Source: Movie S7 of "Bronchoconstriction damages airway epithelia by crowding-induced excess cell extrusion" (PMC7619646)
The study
The authors make airways constrict with methacholine (MCH) in lung slices from immune-primed mice, film them live, and test what constriction, the airway relaxant albuterol (ALB) and inhibitors of epithelial cell extrusion do to the airway lining.

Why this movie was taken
It tests a drug combination given once constriction is under way. The ex vivo slice is from a mouse primed for five weeks with house dust mite. It receives MCH (500 mg/ml) for about 15 min, then MCH + ALB (3.5 mM) + gadolinium (Gd3+, an inhibitor of stretch-activated and TRP channels) for about another 15 min. Single panel, a crop of the view in Movie S8. It appears to be transmitted light (brightfield) with no fluorescent marker. The printed clock (min:sec) runs from 00:00, labelled "Addition of MCH", to 32:00, so roughly 30 s per frame if evenly spaced. The scale bar is probably 50 µm, as in the matching figure stills; the movie caption does not say. Red and blue arrowheads were added by the authors to mark sites along the epithelium.

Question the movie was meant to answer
How do the airway and its epithelium behave during MCH, and after ALB and Gd3+ are added?

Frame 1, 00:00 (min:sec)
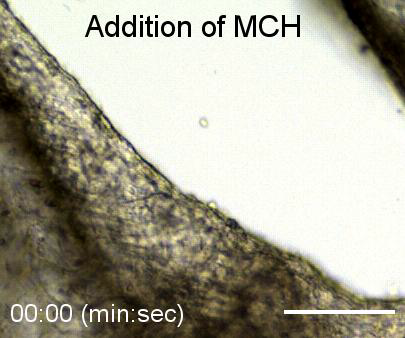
This is the wall of a mouse bronchiole, its epithelium lining an open airspace and its smooth muscle wrapped outside, tethered to the surrounding lung. Methacholine acts on muscle M3 receptors, raising calcium and driving myosin to shorten the muscle ring. Because the epithelium cannot shrink its area as fast, narrowing should fold and crowd it. In other epithelia, crowding activates stretch-sensitive channels such as Piezo1 and triggers extrusion, in which neighbours squeeze a cell out while keeping the barrier closed. Albuterol should later relax the muscle through β2 receptors and cAMP, while Gd3+ should block the channels that sense crowding. The combination therefore asks whether opening the airway and sparing its lining can be achieved together.

At the moment of methacholine addition the airway still looks relaxed: the lumen is wide, the opposite wall lies far away, and the epithelium keeps a gently curved, nearly continuous apical border without deep folds. The mottled band behind that border is probably epithelium seen obliquely through the slice thickness; without a marker, muscle cannot be separated from it. One small rounded body floats in the lumen and a few bumps sit on the border, perhaps cells or debris shed earlier, so this is the baseline for judging later loss.

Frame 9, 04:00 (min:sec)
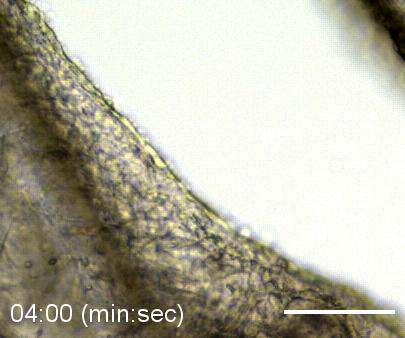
Four minutes into methacholine, the airway has not clearly constricted. The near wall has shifted toward the lumen, but the far wall has moved away by a similar amount, so the slice has probably drifted or been tugged as a whole and the airspace stays wide. M3 signalling in muscle usually takes seconds to minutes. The muscle here may still be gaining force against the lung tethers, with drug penetration into the slice adding delay, or this segment may respond weakly.

The epithelium remains a continuous sheet without deep folds, so it shows little sign of strong compression. Its apical edge has become slightly uneven, with small rounded bumps along the upper stretch by 03:30 to 04:00. These could be domed cell apices, blebs or adherent debris; none is seen detaching, so I would not call them extrusions. The bright rim and sharper dark strands appear abruptly at 02:00 with a focal shift, so they are not evidence of remodelling.

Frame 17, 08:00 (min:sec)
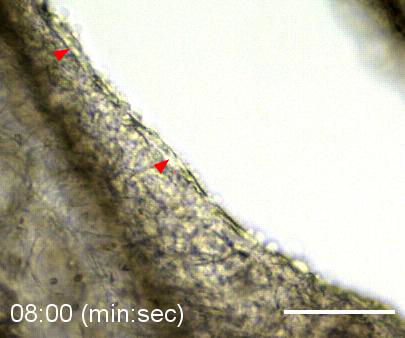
The epithelial surface is now changing, although the airway still has not clearly closed. Both walls keep shifting in the same direction by similar amounts, so the lumen stays wide and whole-slice motion remains likely. Methacholine may still be loading the wall locally: muscle contracting against the lung tethers can shear or crowd the lining before the lumen narrows much.

At the two sites the authors mark, from 04:30 and 05:00, a thin superficial strip becomes distinct from the tissue beneath. At the second, a pale line between the layers sharpens by 07:30 to 08:00, suggesting that epithelium is lifting or cells are being squeezed upward. A fold edge or focal change could look similar.

Rounded bodies also become more numerous along the apical border, especially near the upper and lower ends. They may be blebs, cells being extruded or mucus-like material. Small particles drift through the lumen, but no cell is seen leaving the sheet, so extrusion remains probable rather than shown.

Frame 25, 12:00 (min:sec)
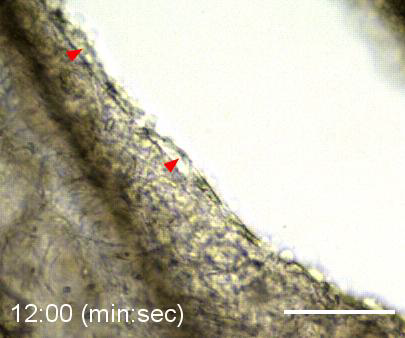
The epithelium is separating further from the tissue beneath it at the second marked site. The pale line there opens into a clear pocket by about 09:30; the upper part of the gap widens from just over 1 µm at 08:00 to about 4 µm at 12:00, taking the scale bar as 50 µm, and is bridged on its luminal side by a thin strip still attached at both ends. Growth over several minutes, with the gap moving along with the wall, makes the focal change I allowed for earlier less likely. Contracting muscle probably shears or buckles the lining until cell–cell or basal attachments yield. Fluid could then fill the space, although a swelling cell or vacuole could look similar.

At the upper site a narrow clear band also widens between the superficial layer and a dark seam beneath it, so the lifting is not confined to one spot. Between the two sites, a cluster of rounded material bulges from the apical surface. This fits crowded cells being squeezed upward, but no cell is seen detaching. The larger rounded bodies farther down stay attached as the wall moves.

The near and far walls move together and the lumen does not measurably narrow. Damage here does not seem to need airway closure.

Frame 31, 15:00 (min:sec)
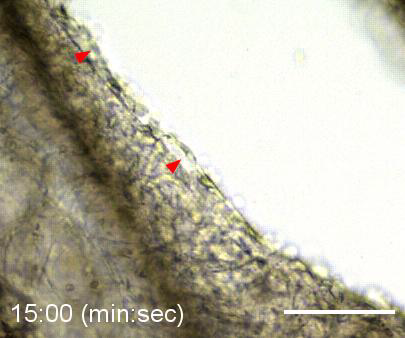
The lining is now accumulating injury rather than the airway closing. The pocket at the second marked site has widened a little further, and the strip over it arches more clearly into the lumen while staying anchored at both ends. This slow growth suggests continued lifting or fluid filling, probably because the contracted wall keeps the epithelium buckled or sheared. Just above, the rounded cluster remains attached beside a small clear notch, so squeezed-up cells are plausible but extrusion is still not shown.

Faint, clear spheres also appear along the apical border: one below the pocket is visible by 14:00 and persists to 15:00, with another nearer the pocket at the end. They look like blebs, in which pressure pushes membrane off a weakened actin cortex, a common sign of cell stress; mucus droplets could look similar.

The wall shifts only slightly and the lumen stays wide. With no relaxant label yet, this is probably the damage present when the combination goes on.

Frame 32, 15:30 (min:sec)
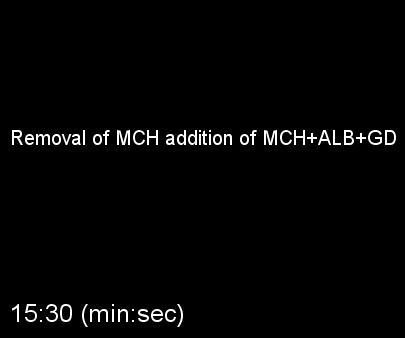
The tissue is out of view at 15:30 while the bath is exchanged, so nothing can be said about the wall over this half minute. The muscle still faces methacholine, now with albuterol and Gd3+, so any relaxation must work against ongoing M3 drive. In airway muscle generally, β2 signalling through cAMP does this by damping calcium signals and lowering myosin's sensitivity to calcium.

Gd3+ acts on the lining instead. In other epithelia, crowding-activated channels lead to S1P release and Rho-driven contraction in neighbouring cells, so a channel block should mainly stop new extrusions. Cells already being squeezed out may be past that step, and relaxation need not reattach the strip lifted over the pocket.

The 15:00 state is therefore the comparison: wide lumen, open pocket, attached rounded cluster and bleb-like spheres. Because the lumen narrowed little, relaxation may be hard to see. Fluid exchange could also shift the slice or rinse off loose cells, so an abrupt difference in the next view would not by itself show a drug effect.

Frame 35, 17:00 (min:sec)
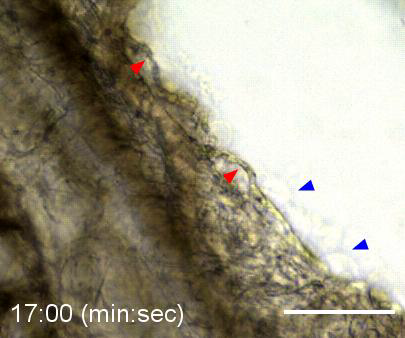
The lining enters the combined treatment more disrupted than it was at 15:00. Up to 90 s after the exchange began, the pocket at the second marked site is still open and deeper, at about 6 to 7 µm against 4 to 5 µm before, taking the scale bar as 50 µm. Its thin roof arches into the lumen and stays anchored at both ends. At the upper site, another clear space lies beneath a raised strip, and a dark seam runs from there under the rounded cluster toward the pocket, as if a longer stretch of lining had lifted. The step was not filmed. Continued methacholine drive, fluid flow during the exchange or a changed tilt of the slice could each explain it. Relaxing the muscle would remove the force on these strips, but would not by itself restore their basal attachments or drain fluid beneath them.

Pale, rounded bodies about one cell wide lie just off the apical surface from below the pocket down to the lower end, with new author arrowheads at two places among them. Smaller clear spheres already lined this stretch at 15:00, so at least some probably grew or merged during methacholine and the exchange rather than arising from the new drugs. Their clear interiors fit large blebs or mucus better than intact cells, though swollen, dying cells remain possible.

The lumen is about as wide as at 15:00, so airway relaxation cannot be judged yet, and neither can Gd3+ protection.

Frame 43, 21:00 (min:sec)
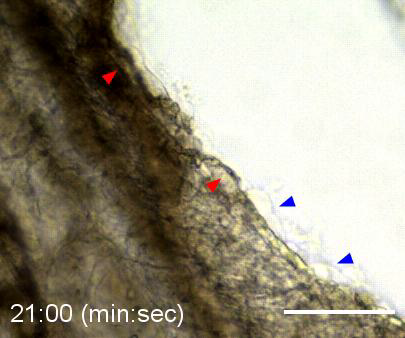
The airway is opening slightly, as expected if albuterol is relaxing the muscle and the lung tethers are pulling the wall outward. The near wall draws back about 6 µm by 21:00, taking the scale bar as 50 µm, but the far wall shifts about 4 µm the same way, so most of this is slice motion. What remains is a widening of about 2 µm, some 2 to 3% of the lumen, gained at a steady pace. The deeper wall retreats almost equally at the upper and lower sites.

The damaged lining recovers unevenly. At the upper site, the clear space beneath the raised strip becomes much less distinct by 19:00, so the strip may be settling back, although the tissue there darkens as a whole and tilt or refocusing could hide the gap. The lower pocket keeps its arched roof and narrows by no more than about a tenth.

The pale, round body against the lining just below the pocket is flattening: its outer rim moves from about 10 µm to 8 µm above the epithelium. A bleb losing pressure, or mucus spreading over the surface, would do this. A thin, membrane-like outline comes into view along the upper apical surface from about 18:00, perhaps a large bleb or mucus film. The rounded cluster persists, and no cell is seen leaving. That is compatible with Gd3+ limiting further extrusion but does not demonstrate it.

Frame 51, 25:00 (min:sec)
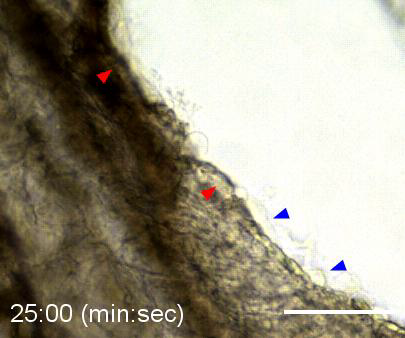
The lining is partly settling while the muscle is being relaxed. Along the stretch between the two later author marks, a clear line separated a thin superficial strip from the tissue beneath; it was almost as bright as the lumen around 20:00 and fades markedly by 25:00. That would fit the strip lying back on its bed as channel block and relaxation remove the force lifting it, though slow defocus or darkening of the slice could also hide a gap. The pale body just below the pocket keeps flattening against the surface. The pocket is slightly narrower, but its roof stays raised and anchored over a pale gap, so easing muscle tension has not closed it.

A clear, thin-walled sphere about one cell wide stands between the rounded cluster and the pocket. It is faintly outlined from before 21:00, distinct by 22:00 to 22:30 and persists to 25:00; sharper focus probably explains part of its appearance. A smaller one becomes distinct at the lower end of the pocket roof. In other cells, blebs usually retract over 1–2 min as the cell pulls the re-formed cortex back (PMC4632591), so this persistence suggests a failing cortex in an injured cell, or a mucus droplet.

The lumen widens by only about 1 µm more, since the far wall follows most of the near wall's retreat. The cluster remains attached and no intact cell leaves, but Gd3+ protection still cannot be separated from little remaining extrusion drive.

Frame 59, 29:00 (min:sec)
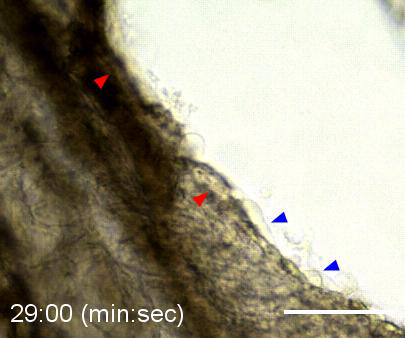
The pale body just below the pocket keeps spreading against the epithelium rather than ballooning. Its outline sharpens from 26:30 and by 29:00 it reads as an elongated blister, but it occupies the place of the round body present since 17:00, and its rim now stands only about 6 µm off the lining against about 10 µm then, taking the scale bar as 50 µm. Lower pressure inside a bleb, or mucus wetting the surface, would flatten it in this way; clearer focus accounts for its stronger outline. The sphere between the cluster and the pocket persists without retracting, which further favours a failed cortex or secreted material over the healthy bleb cycle.

The near wall draws back by little more than 1 µm and the far wall follows for about half of that, so any relaxation under albuterol is nearly complete. The pocket roof remains raised over a pale gap and the rounded cluster stays attached. The clear line beneath the superficial strip farther down stays faint, compatible with that strip lying closer to the tissue. No intact cell leaves, which is compatible with Gd3+ limiting extrusion, but some surface injury evidently persists despite the combination.

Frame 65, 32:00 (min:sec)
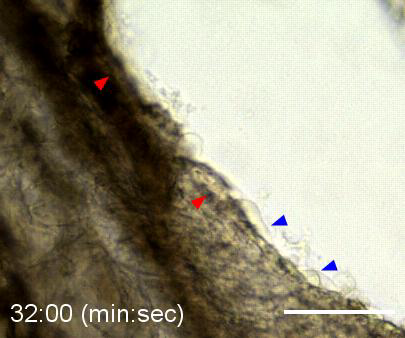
The system has reached a near-steady state: both walls have almost stopped moving, so any muscle relaxation under albuterol is probably largely complete, or balanced against the remaining methacholine drive. The lumen is only about 4% wider than at 17:00, and it had not measurably narrowed beforehand, so this segment is a weak test of airway reopening.

The lining has settled in places without being restored. The pocket at the second site is still present beneath its anchored roof, but the roof is flatter and the gap about a tenth to a fifth narrower than at 17:00, with granular material beneath it. Farther down, the pale blister lies low against the surface and the clear line beneath the superficial strip remains lost, which fits partial reattachment, although gradual darkening and refocusing make gaps harder to see. At the upper site no open gap can be made out for the same two reasons.

The sphere beside the rounded cluster has lasted about ten minutes since it became distinct and neither retracts nor bursts, which fits failed cortical repair or stable mucus better than active blebbing. The cluster stays attached and no intact cell leaves. In a different airway given albuterol without Gd3+ in the same study, a lifted sheet kept rising over these minutes and the space beneath it more than doubled in area. The contrast is what Gd3+ protection would predict, but it compares two airways that were damaged to different degrees.

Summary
Methacholine drives airway smooth muscle to shorten through M3 receptors. The lining it encloses should then be crowded, which in other epithelia triggers extrusion through the stretch-sensitive channel Piezo1 and S1P (PMC4337653). Here the lining began as a smooth, continuous sheet (00:00). By 04:00–08:00 its apical border had roughened, and thin superficial strips had become distinct at two marked sites. A clear pocket opened beneath one strip by about 09:30 and widened to 4–5 µm by 15:00 (scale bar taken as 50 µm), probably because the epithelium was lifting. Meanwhile both walls moved together with the whole slice, and the lumen did not measurably narrow.

When the view returned at 17:00, with methacholine still present, the pocket was deeper and pale bodies stood off the surface. Over the next 15 min the near wall drew back, but about two thirds of that was slice motion; the lumen itself widened by about 4 µm, or 4%, mostly by 23:00. Albuterol, acting through β2 receptors and cAMP, could explain this. The lining partly settled: the pocket narrowed by a tenth to a fifth, the pale body below it flattened from about 10 to 5–6 µm, and the clear line beneath the strip farther down faded. A rounded cluster and a clear sphere persisted. No intact cell was seen leaving.

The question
The movie answers partly. During methacholine, the epithelium roughens and separates locally (00:00 against 12:00), but constriction is absent in this segment: in the uncropped view of the same slice the distance between the walls stays within 1–2% of its starting value through 12:00 and is slightly larger by 15:00. After albuterol and Gd3+, the lumen opens slightly (17:00–32:00), compatible with relaxation, though there was little constriction to reverse. Detachment stops progressing and partly reverses. The authors read this as Gd3+-induced reattachment, marked by their second set of arrowheads; the frames support flattening and closer contact there, but the marked pocket is still not closed at 32:00. In the companion movie of another airway given albuterol without Gd3+, the space under a lifted sheet instead grew more than twofold over the same minutes (17:00–32:00). That contrast favours protection by Gd3+, but it is one airway each, the other airway was already more damaged, and the hidden exchange, darkening tissue, focal changes and lack of markers leave the size of the effect open.

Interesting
1. The lining seems to separate locally without airway closure (09:30–15:00). Shear or local buckling may be enough to injure it. I am moderately confident of a gap, and more so because the companion airway shows a whole epithelial sheet lifting off. Live membrane and basement-membrane labels in three dimensions, with muscle contraction blocked in one group, would test this.

2. The clear sphere beside the cluster lasts about ten minutes without retracting, while the pale body below the pocket flattens (17:00–32:00). In other cells blebs retract in 1–2 min (PMC4632591). The sphere could be a bleb whose cortex has failed, and the flattening body a bleb losing pressure or mucus wetting the surface. I am confident of persistence and of the flattening, but not of identity. Membrane, actin and mucin labels with a death dye would separate these, and omitting Gd3+ would test for a drug effect.

3. Fine particles just off the upper surface keep a similar arrangement from 25:00 to 32:00. They may be held in mucus or on membrane from injured cells, whereas free debris should drift. Confidence is low to moderate. Mucin staining, bead tracking and a mucus-dissolving treatment would test this.

